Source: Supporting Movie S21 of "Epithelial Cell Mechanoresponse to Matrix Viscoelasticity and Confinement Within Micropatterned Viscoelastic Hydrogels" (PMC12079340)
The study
The authors make polyacrylamide hydrogels whose stiffness and stress relaxation can be set separately, coat them with fibronectin either uniformly or as narrow lines, and test how matrix mechanics and spatial confinement affect single MCF-10A human breast epithelial cells.

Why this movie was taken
It is one of four time lapses of cells confined to 5 µm wide fibronectin lines, one per gel type. This one is listed as the stiff elastic gel (Young's modulus about 3 kPa); the gel type is not printed in the frames, so it rests on the file's caption. Cells were plated at low density, left to adhere for 24 h, and treated with mitomycin C for 1 h before filming to stop division. Grey is DIC (transmitted light); blue is DNA. Single panel; the lines are not themselves labelled with a marker. Images were taken every 3 min for 15 h; the clock shows hh:mm. Scale bar 100 µm.

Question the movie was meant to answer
How do cells confined to narrow adhesive lines on this gel behave over 15 h, in shape, position and direction of any movement?

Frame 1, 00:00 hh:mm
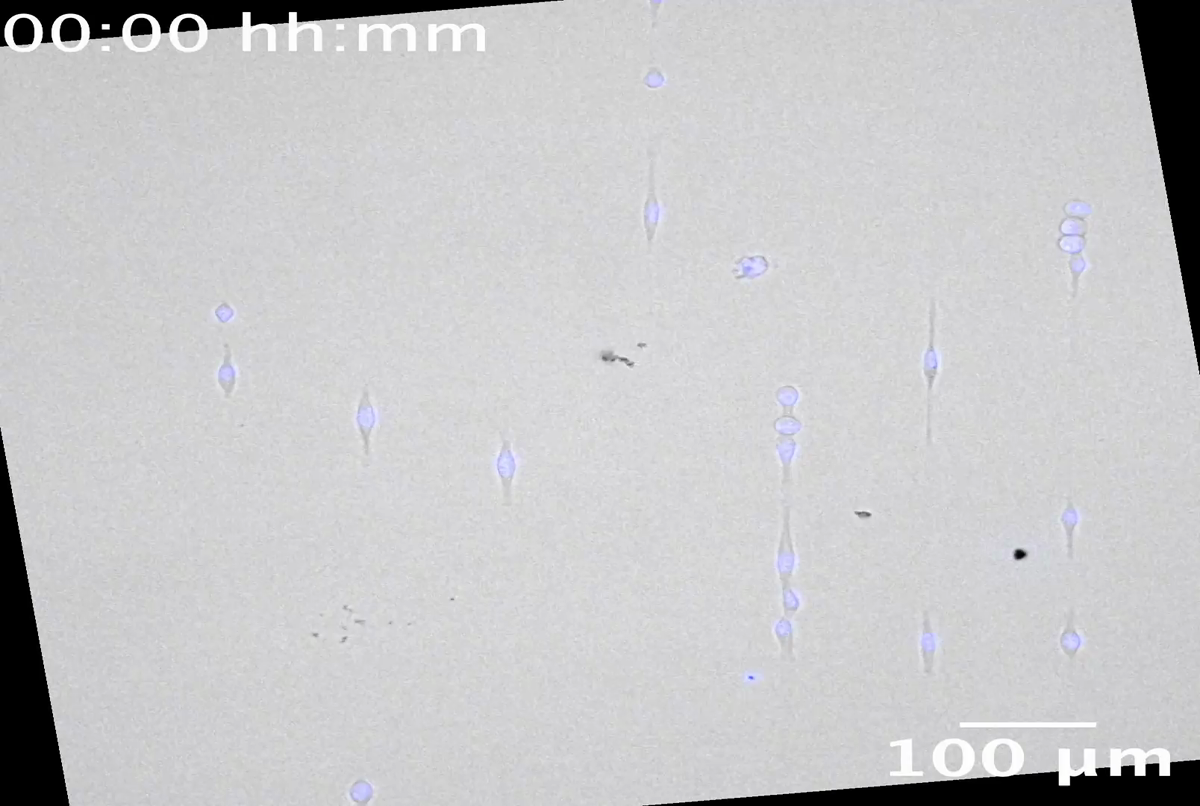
These are single human breast epithelial cells held on fibronectin tracks only 5 µm wide, with non-adhesive polyacrylamide between them. Integrins can grip only the fibronectin, so adhesions, actin protrusions and myosin traction are forced onto one axis. To migrate, a cell must break symmetry: one end protrudes while the other releases. If both ends pull equally, it stretches but stays put. A mostly elastic gel of about 3 kPa (per the caption) should store the cell's pull rather than relax under it, and the movie asks whether that supports lasting, directed movement. Mitomycin C is meant to block division, so changes in position should reflect motility.

After 24 h of adhesion, the cells have already taken on the pattern: they sit in parallel columns roughly 100 µm apart, revealing the unlabelled tracks. Many are spindles, with the nucleus in a body that bulges wider than the track and thin processes along it. One cell reaches about 160 µm tip to tip with two long arms (the picture is stretched about 1.5-fold across the tracks, so lengths along them are longer than the bar suggests); another has one arm much longer than the other, possibly an early polarity or a trailing tail. Others remain round, probably weakly spread, and some touch in short stacks, where neighbours may block movement. A ragged DNA-positive body between tracks may be dying, or a cell stuck to debris. Direction cannot yet be judged.

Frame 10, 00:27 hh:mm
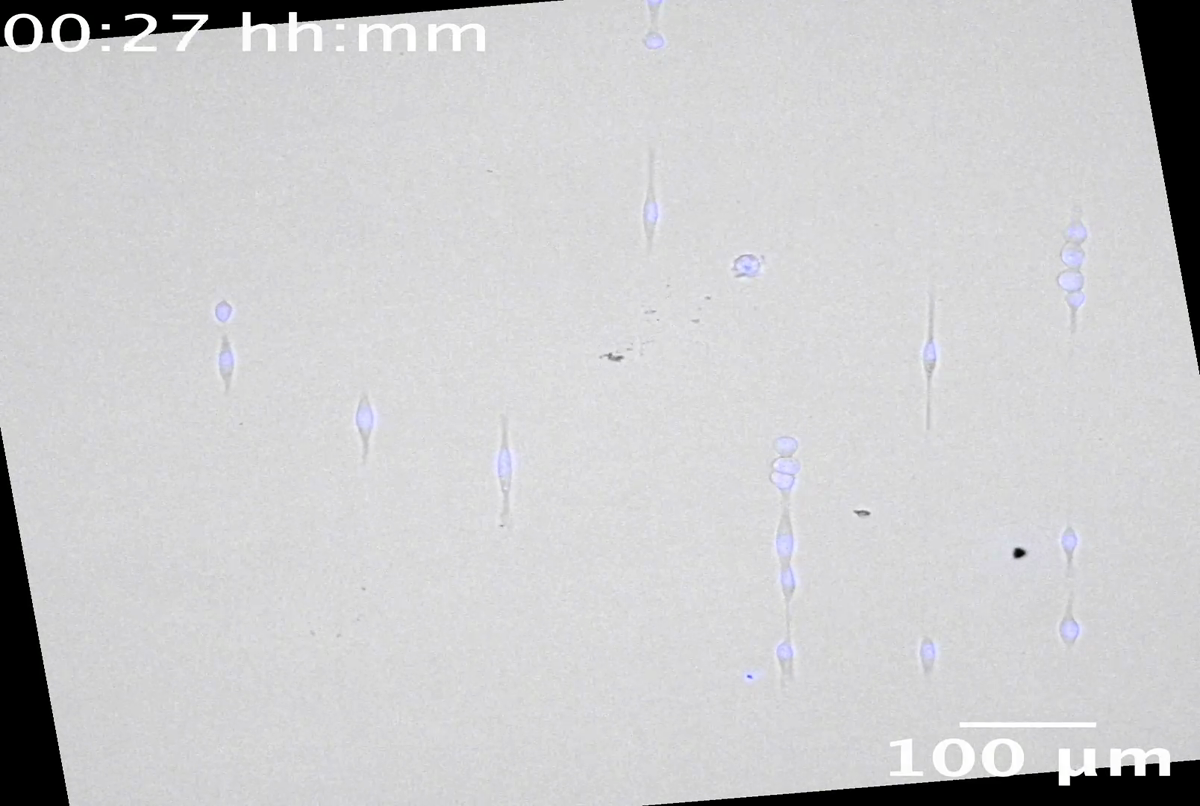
Several cells are already migrating, each keeping one direction, while others only stretch: being confined to a line permits movement but does not ensure it. Fixed debris holds still, so the shifts are not drift. A round cell travels about 40 µm along its track, roughly 1.5 µm/min, and the four-cell stack advances as a train with a thin process at its front, so my earlier suggestions that round cells are weakly engaged and stacks are blocked do not hold up generally. Neighbours on one line also approach each other, mostly with processes leading, as expected if actin protrusion and new adhesions at that end pull the body forward. In the crowded column, the upper trio closes on a pair coming the other way, while the bottom cell leaves that pair.

The cell with one long arm barely moves, so the arm alone does not predict migration. Another lengthens from about 70 to 120 µm at both ends with its nucleus in place, probably from balanced protrusion and traction.

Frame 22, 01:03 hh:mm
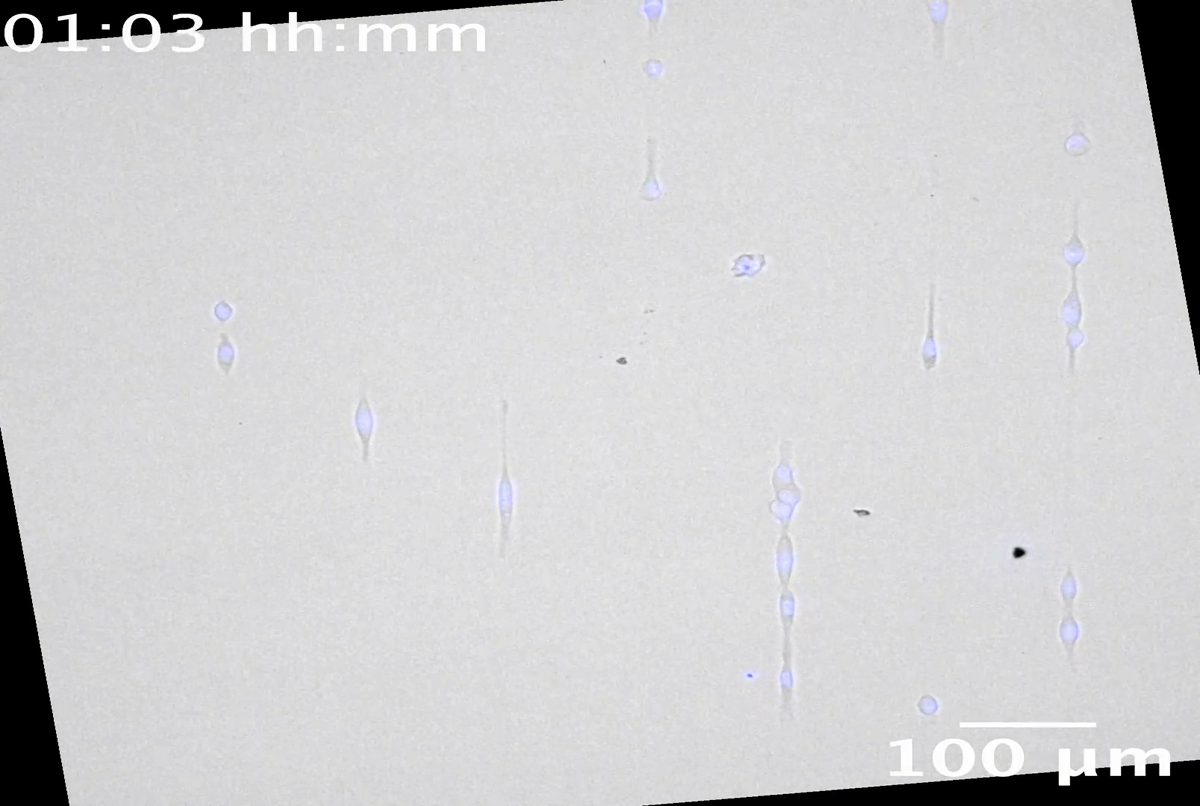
Several stretched cells are now breaking symmetry, by giving up one end or by shifting the nucleus. The cell with two matched arms withdraws one almost completely, from about 85 to 25 µm and faster toward the end, while its nucleus and other arm stay put. That fits adhesions failing under myosin tension, but polarity has not yet become travel.

The one-armed cell, which I said barely moved, has pulled in its short end and shifted about 27 µm toward its long arm. The cell that had lengthened at both ends instead moves its nucleus about 35 µm away from what is now its longest arm, so a long arm can be front or tail.

Direction also flips at neighbours. The travelling round cell touches the process of a cell at the field's edge, stops by about 00:36 and turns back, covering 45 µm. The four-cell train splits: one end cell reverses and leaves at nearly 3 µm/min, while the lower pair continues onward. Contact repulsion could explain both. In the crowded column the pair has reversed, so all six cells briefly move the same way until the top cell stalls. Elsewhere, one cell migrates about 50 µm into contact with a stationary neighbour.

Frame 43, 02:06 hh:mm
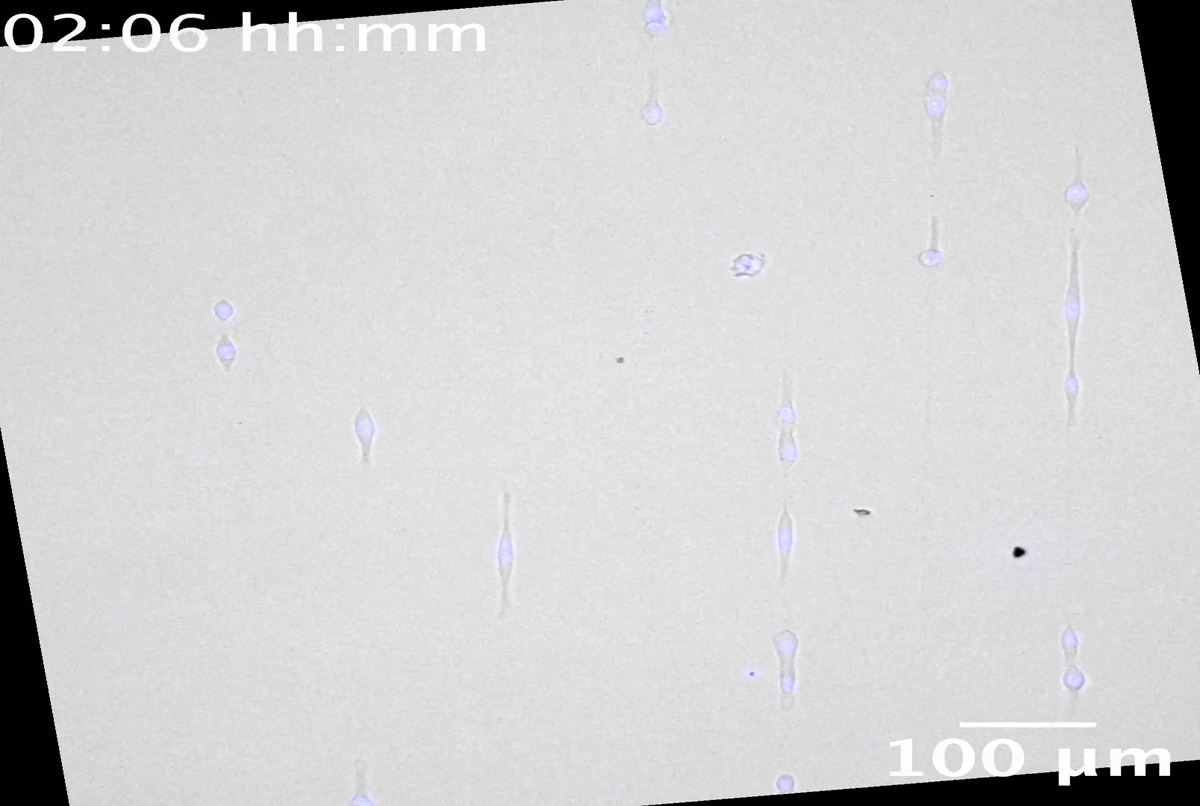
Reversals, partings and tail retraction dominate this hour, and encounters seem to help set direction. A cell on the line with three cells travels about 43 µm toward an approaching neighbour, meets its leading arm and reverses at roughly 2 µm/min; the neighbour keeps its course. This one-sided response supports contact repulsion, though spontaneous reversal remains possible. Elsewhere, the stationary neighbour that was struck earlier moves off about 54 µm with the arrival close behind, so contact can also start a pair moving.

The crowded six no longer move together: the top two turn back, the third drifts onward, and the others advance 85–117 µm, opening gaps. The cell that left the train holds its direction at about 2.8 µm/min until it exits. A cell from that train stretches to about 140 µm, nucleus almost fixed, as neighbours leave on both sides, perhaps spreading into free track or tugged through lingering junctions.

The cell that lost a matched arm now migrates about 95 µm toward the arm it kept, accelerating from 0.8 to nearly 2 µm/min, so releasing one end did lead to travel. The one-armed cell covers about 80 µm toward its arm at a steady 1.3 µm/min, whereas the cell that moved away from its longest arm now reels it in from about 120 to 65 µm, confirming a tail. The far-left pair stays put.

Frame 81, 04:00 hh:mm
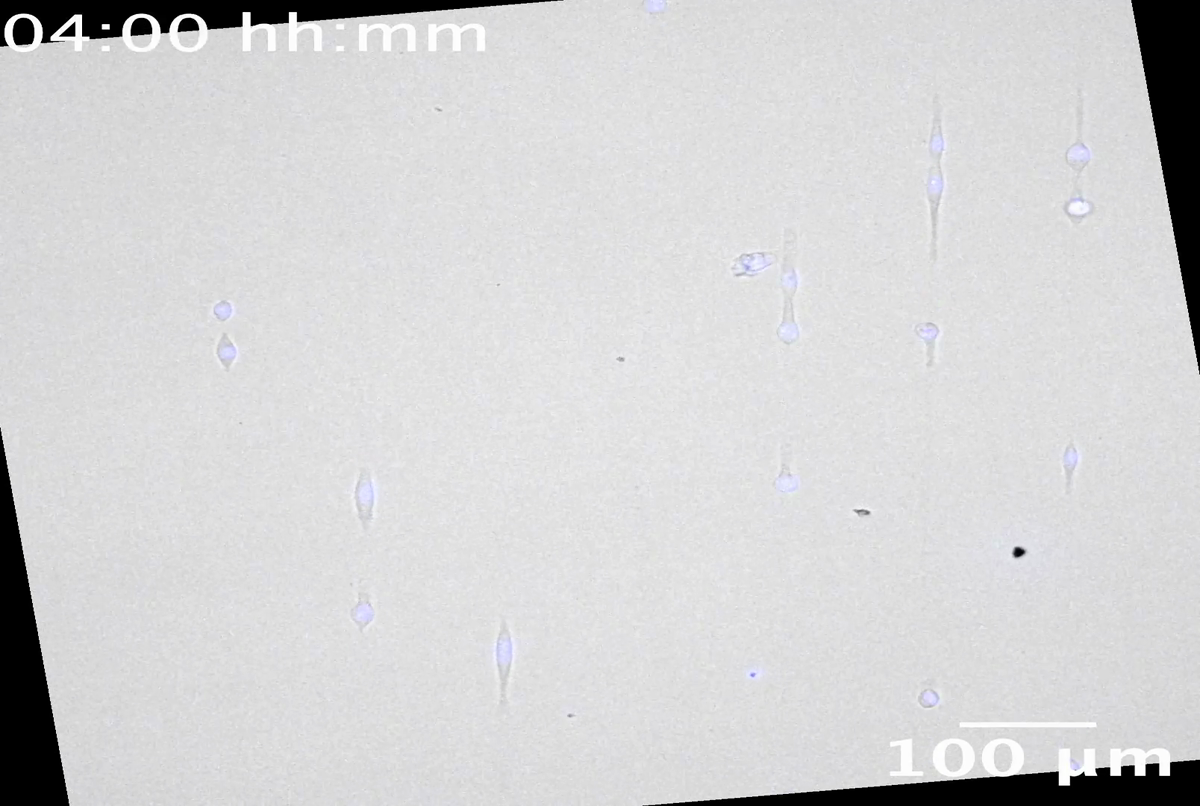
A stretched cell from the former train apparently divides, despite mitomycin C: within about 20 min it abandons both arms and rounds up, bright in DIC, by 02:39; two rounded bodies appear by 03:00 and one respreads on the track. Chromosomes are not resolved, but mitosis is likeliest, perhaps in a cell already past DNA replication when dosed, so my assumption that division was fully blocked was too strong. The respread daughter then migrates about 80 µm with the rounded body perched on it. By 04:00 only the rounded one is distinct; the other probably lies beneath it.

Contact again coincides with reversal. A single cell meets an oncoming pair, then retreats about 155 µm at roughly 1.9 µm/min while the pair stalls and stretches, further supporting contact repulsion.

Isolated cells alternate between stretching and travel. One withdraws an arm, migrates about 110 µm, then stops and spreads at both ends; another, anchored since the start, retracts one end and advances about 70 µm. In the crowded column, the top pair persists for about 140 µm, and the third cell stalls, then turns to follow them for about 60 µm. The far-left pair remains stationary.

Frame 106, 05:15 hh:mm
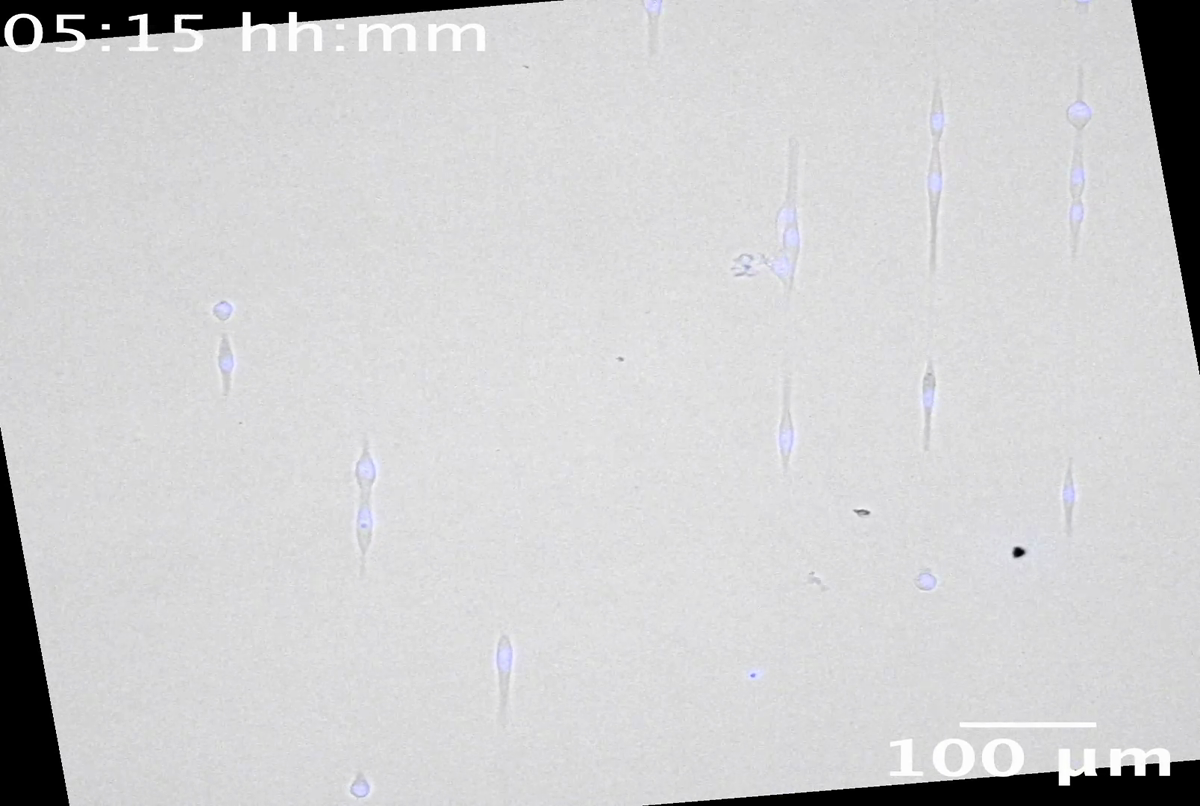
Two nuclei now settle the apparent division. The second emerges beside the rounded body by 04:12, the body respreads, and both daughters line up on the track about 40 µm apart, so this cell completed division despite mitomycin C.

Contact does not always cause reversal. One rounded cell migrates about 105 µm up to a stationary neighbour. After they touch, the neighbour begins moving off the same way, about 26 µm, while the arrival stays behind it. Repulsion of the struck cell, pushing or adhesion-coupled following could each explain this.

Another rounded cell covers about 47 µm in 30 min, then halts and spreads both ends, again trading travel for stretch. The stalled pair stretches further, its nuclei moving from about 45 to 69 µm apart.

The ragged clump between the tracks contains a live cell. As a migrating pair passes, a smooth DNA-positive body bulges from the clump and sends a thin process to the track, then crawls across by about 05:06 and wedges in beside the pair, leaving a ragged remnant behind. My reading of the whole clump as dying or debris-bound therefore fits only that remnant. Reaching the fibronectin, or the passing cells themselves, could have provided the grip.

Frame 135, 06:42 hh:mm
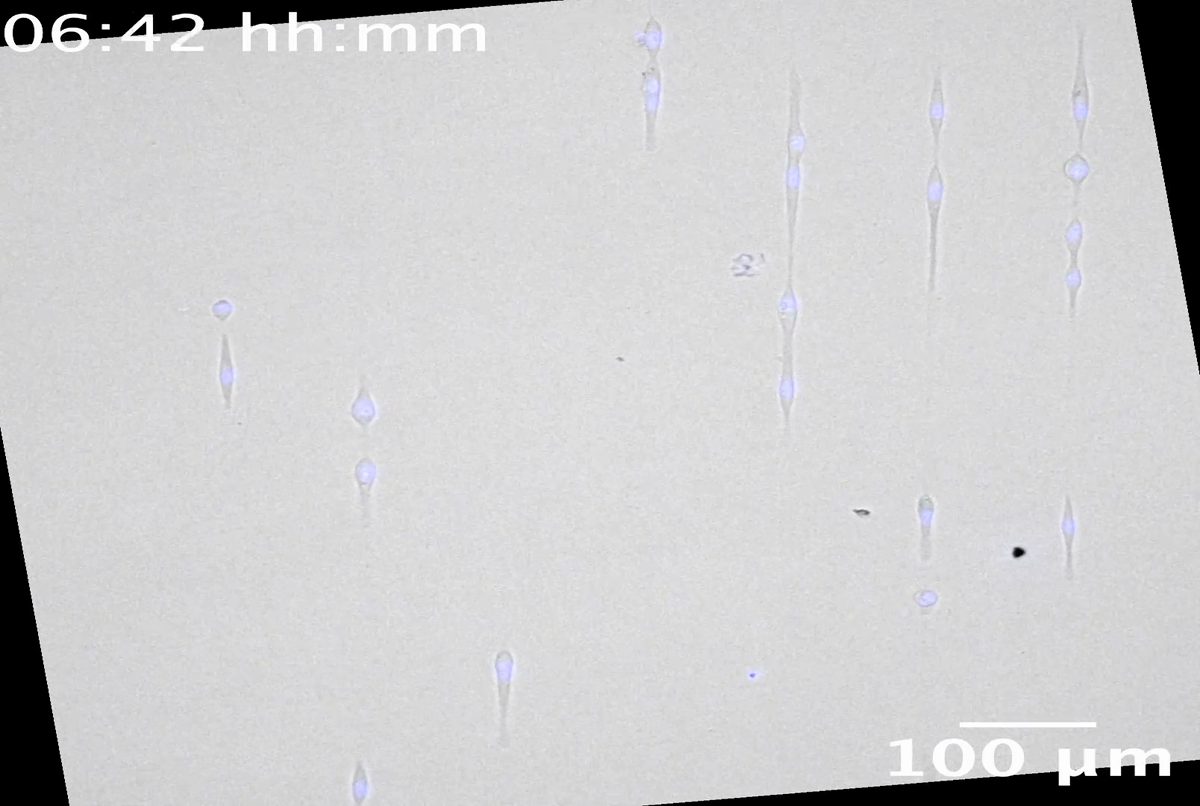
The cell that came off the ragged clump behaves like any other once on the track: it moves about 40 µm along it and spreads thin processes at both ends. The pair it had abutted migrates about 70–80 µm the other way.

Contact keeps redirecting cells. Two cells on one line approach head-on; the round one stalls as the larger cell nears and, once the larger cell's leading process reaches it, retreats about 70 µm at roughly 1.6 µm/min, while the other continues but slows. In the daughters' column, a newcomer reaches a resting round cell, which moves off about 65 µm only afterwards; the newcomer stops and stretches. Contact repulsion fits both, though pushing could explain the second. The daughters also migrate ahead, widening from about 40 to 51 µm apart.

Another pair travels together, closes up, then separates as its rear cell turns back. The stalled pair stretches further, nuclei now about 87 µm apart, consistent with opposed pulling.

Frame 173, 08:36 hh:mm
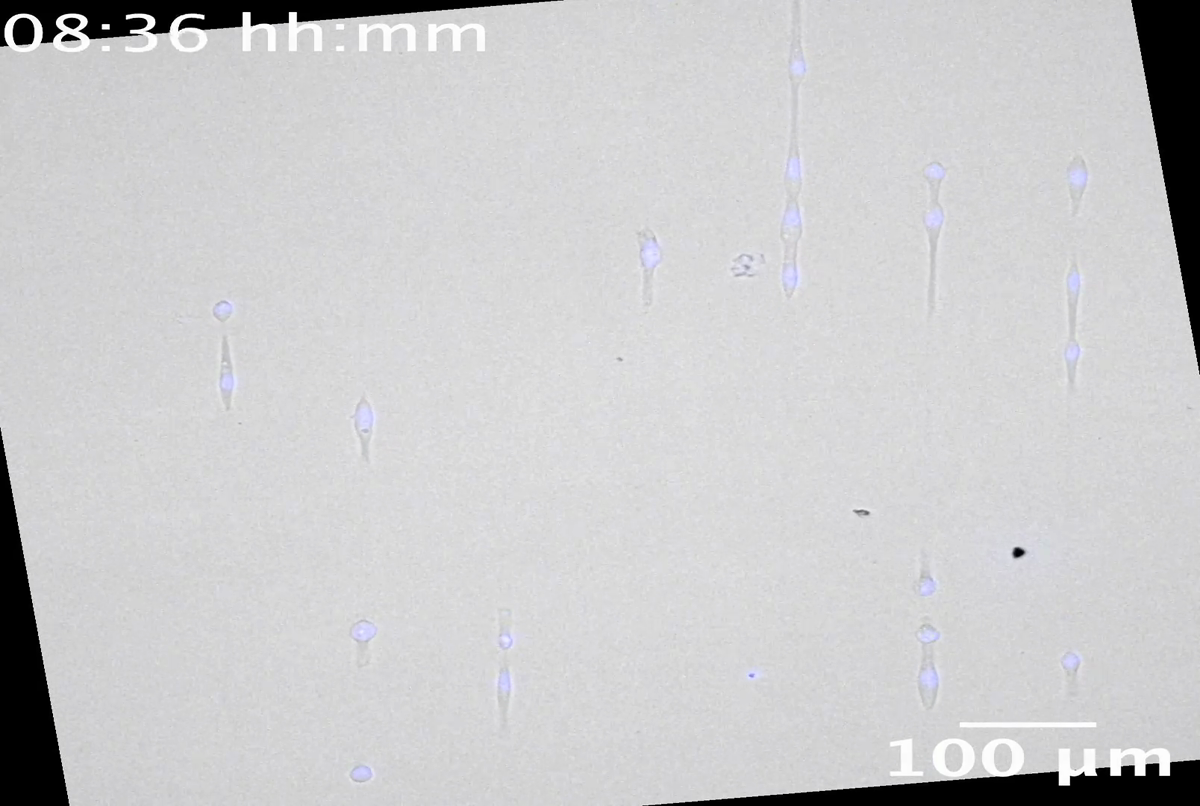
A second cell divides despite mitomycin C. It reels in its long process, leaving a thin fibre on the track, rounds up by 07:21, becomes two bodies by 07:57, and the daughters then align and spread along the track, nuclei about 48 µm apart. With two divisions, the block looks incomplete.

Two stretched pairs, nuclei about 90 µm apart, shorten to about 64 and 51 µm as an outer cell in each withdraws its end process and moves toward its partner. Adhesion release under myosin tension would explain this, so their stretch was reversible. The first of these pairs, which includes the cell from the clump, also migrates about 95–120 µm and catches up with the pair ahead, making a four-cell chain.

A head-on meeting again reverses travel: two cells moving the same way meet an arrival, then both back up about 35–40 µm while it keeps its course. Repulsion fits, though pushing could contribute.

Free track supports persistence: two cells leaving neighbours travel about 165 and 175 µm at 1.4–1.5 µm/min, and a former spindle starts slowly, then covers about 145 µm with its body compact. The first daughters separate to about 79 µm; the far-left pair remains parked.

